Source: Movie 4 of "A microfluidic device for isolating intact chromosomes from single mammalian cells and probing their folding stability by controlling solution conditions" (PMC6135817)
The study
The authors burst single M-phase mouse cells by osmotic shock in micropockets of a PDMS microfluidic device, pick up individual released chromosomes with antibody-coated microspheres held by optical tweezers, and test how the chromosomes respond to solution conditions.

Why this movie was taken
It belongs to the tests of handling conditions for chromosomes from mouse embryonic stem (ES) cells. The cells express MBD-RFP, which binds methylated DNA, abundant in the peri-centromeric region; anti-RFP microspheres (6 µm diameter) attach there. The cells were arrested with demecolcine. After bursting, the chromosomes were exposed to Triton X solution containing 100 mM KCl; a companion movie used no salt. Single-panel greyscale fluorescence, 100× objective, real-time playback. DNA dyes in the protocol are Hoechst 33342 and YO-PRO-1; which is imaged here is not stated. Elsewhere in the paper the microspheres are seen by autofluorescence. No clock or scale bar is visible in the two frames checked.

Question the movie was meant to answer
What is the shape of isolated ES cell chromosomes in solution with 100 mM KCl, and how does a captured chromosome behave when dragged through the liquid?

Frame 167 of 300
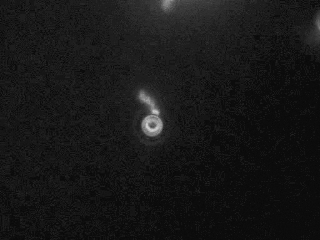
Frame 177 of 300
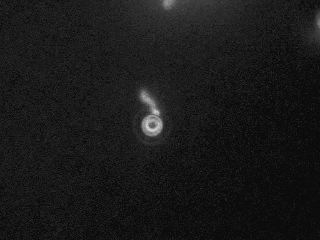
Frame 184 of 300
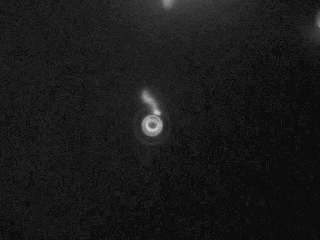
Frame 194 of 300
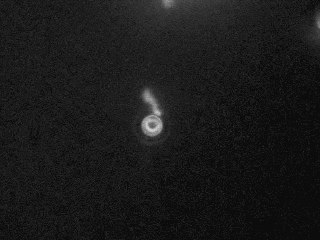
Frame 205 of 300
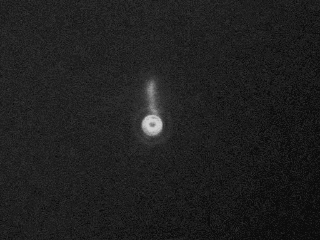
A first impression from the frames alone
The chromosome seems to return to the same off-radial resting angle after being pulled straight. Seen (rough angles read from the close-ups): in the first rest (167-195) the shaft leans about 50 degrees anticlockwise from the radial direction at its anchor, and this angle holds while the anchor itself moves. Under probable drag (203-212) shaft and radius nearly line up. After the quarter turn the lean is only about 15 degrees at 224, about 30 at 248, and 50-60 at 276-297. The two sweeps ran in opposite directions (clockwise, then anticlockwise), yet the resting lean has the same sign and similar size. Inference: the chromosome may have a preferred anchoring angle or an intrinsic bend fixed relative to the sphere, which drag opens and which recovers slowly. That would make the tether an elastic hinge, not a free swivel, and would weaken Note 15's reading that the rod does not swing back. Against it: the largest step follows the sphere shift at 254-263, which could have set the angle mechanically, and these are 2D projections.

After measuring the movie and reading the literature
Bead-held chromosome springs back to its slanted angle
One mouse chromosome stuck to a bead by its centromere end sat at a slant of about 60 degrees, was pulled nearly straight when dragged, and then came back to about the same slant, which suggests a springy joint but rests on one chromosome and one full return, half of which happened while the bead itself was moving.

The claim rests on one chromosome and one full return (1 of 1). Tests that would settle it (repeated releases, a marked bead, 3D imaging, a flow tracer) cannot be run on this file, and the only comparison movie speaks against a general fixed angle.

A mouse ES cell chromosome is bound by its centromere end to a 6 um trapped bead. The first reader saw it rest at a slant, straighten in drag and slant again. I measured each distinct exposure; only about one frame in seven is new.

The observation holds. Lean is 59-63 degrees in the first rest, 16 in drag, then 19, 28, 38, 40, 59 and finally 58-68; the two rests differ by 3.4+-6.0 degrees. Bead-to-tip distance returns too.

Was it drag? The trapped bead is a gauge: its centre scatters 0.06 px at rest and moves 0.5-0.8 px in known or likely drags. From 230 to 251 it lies within 0.08 px of the trap centre. So 19 -> 40 happened without measurable drag. The rest coincides with a bead jump of nearly 9 px and cannot be called passive. Over 230-251 shaft and anchor turned in opposite senses (+15 and -6 degrees, 24 of 24 settings) with length almost unchanged. That fits an internal torque better than flow or tilt, though 6 degrees is small and depends on where the inner end is drawn.

Measurements against: around and after capture, before the drag, the lean wandered from 39 to 62 and then to 84-89, partly by foreshortening. The first rest could be a rod stopped in mid-sweep. Residual flow of a few um/s would escape the gauge. The last rest is out of focus. In Movie 2 a MEF chromosome changed the sign of its lean between moves, though blur and flow make that a poor test; Movie 3 cannot test it.

Best account: side-on binding, probably through many antibody bonds, made a compliant joint that recoils in about 1 s, if playback is real time. The recovery is seen; the spring and its cause are inferred. A thermally wandering free swivel is unlikely (simulated chance about 0.001).

The source paper reports only no swelling and no unfolding in 100 mM KCl; Figs 2-5 show no angle measurement. The nearest paper opened, PMC12246412, notes that stretching rotates the beads. What is left as new is one case of angular recoil, an unsurprising property of an elastic, multiply bonded tether.

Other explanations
1. Residual flow turns the rod (~0.2). For: no landmark after 202; the gauge misses flow below roughly a tenth of the 223 drag, and a few um/s could turn a 7 um rod. Against: opposite turning of anchor and shaft, small though it is.
2. Bead jump (252-265) set the final angle, and agreement with the first rest is chance, that rest being an arrested sweep (~0.15). For: 40 -> 59 falls on the jump. Against: 21 degrees were regained before it.
3. Out-of-plane tilt or bead roll changes only the projection (~0.12). For: focus and bead radius change after 258. Against: length constant through 230-251.
4. Brownian turning of a free swivel (~0.03). Simulated chance of late mean within 6 degrees of 63 is 0.0009, of reaching 40 by the fourth exposure 0.005 (approximate drag, target chosen after the fact).
5. Segmentation or codec artefact (~0.02): setting scans and one measure per exposure argue against it.

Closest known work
Nearest opened: PMC12246412 (passages): chromosome between two optically trapped beads; flow orients a singly attached chromosome, and stretching rotates the beads to align it. Same: load changes the bead-chromosome angle. Differs: telomere biotin attachment; no rest angle or angular recoil in the passages read. Left as new: the return to a slant after load, in one chromosome.
PMC9117150 (opened, passages): one-bead attachment then flow-stretching; force-extension.
PMC8042024 (opened): optically driven tools for DNA; no joint angle in passages read.
PMC117633, Poirier et al. 2002, bending rigidity of mitotic chromosomes: not openable, known from its citation only. Elastic recovery of isolated chromosomes is general knowledge here.
PMC3246460: abstract only; loops add bending rigidity in a model.

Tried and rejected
Background glow as a marker of stage motion after 202: featureless. Remembered curvature of the arm: lateral offsets about 1 px or less beyond the inner end. Holding of the lean within a rest as proof of a spring: a free rod would hold nearly as well. Movie 2 frames 598-616 and 631-652: bead merged with chromosome. The capture lean as a clean third rest: dropped, it drifts 39-89. Bead spin could not be followed.

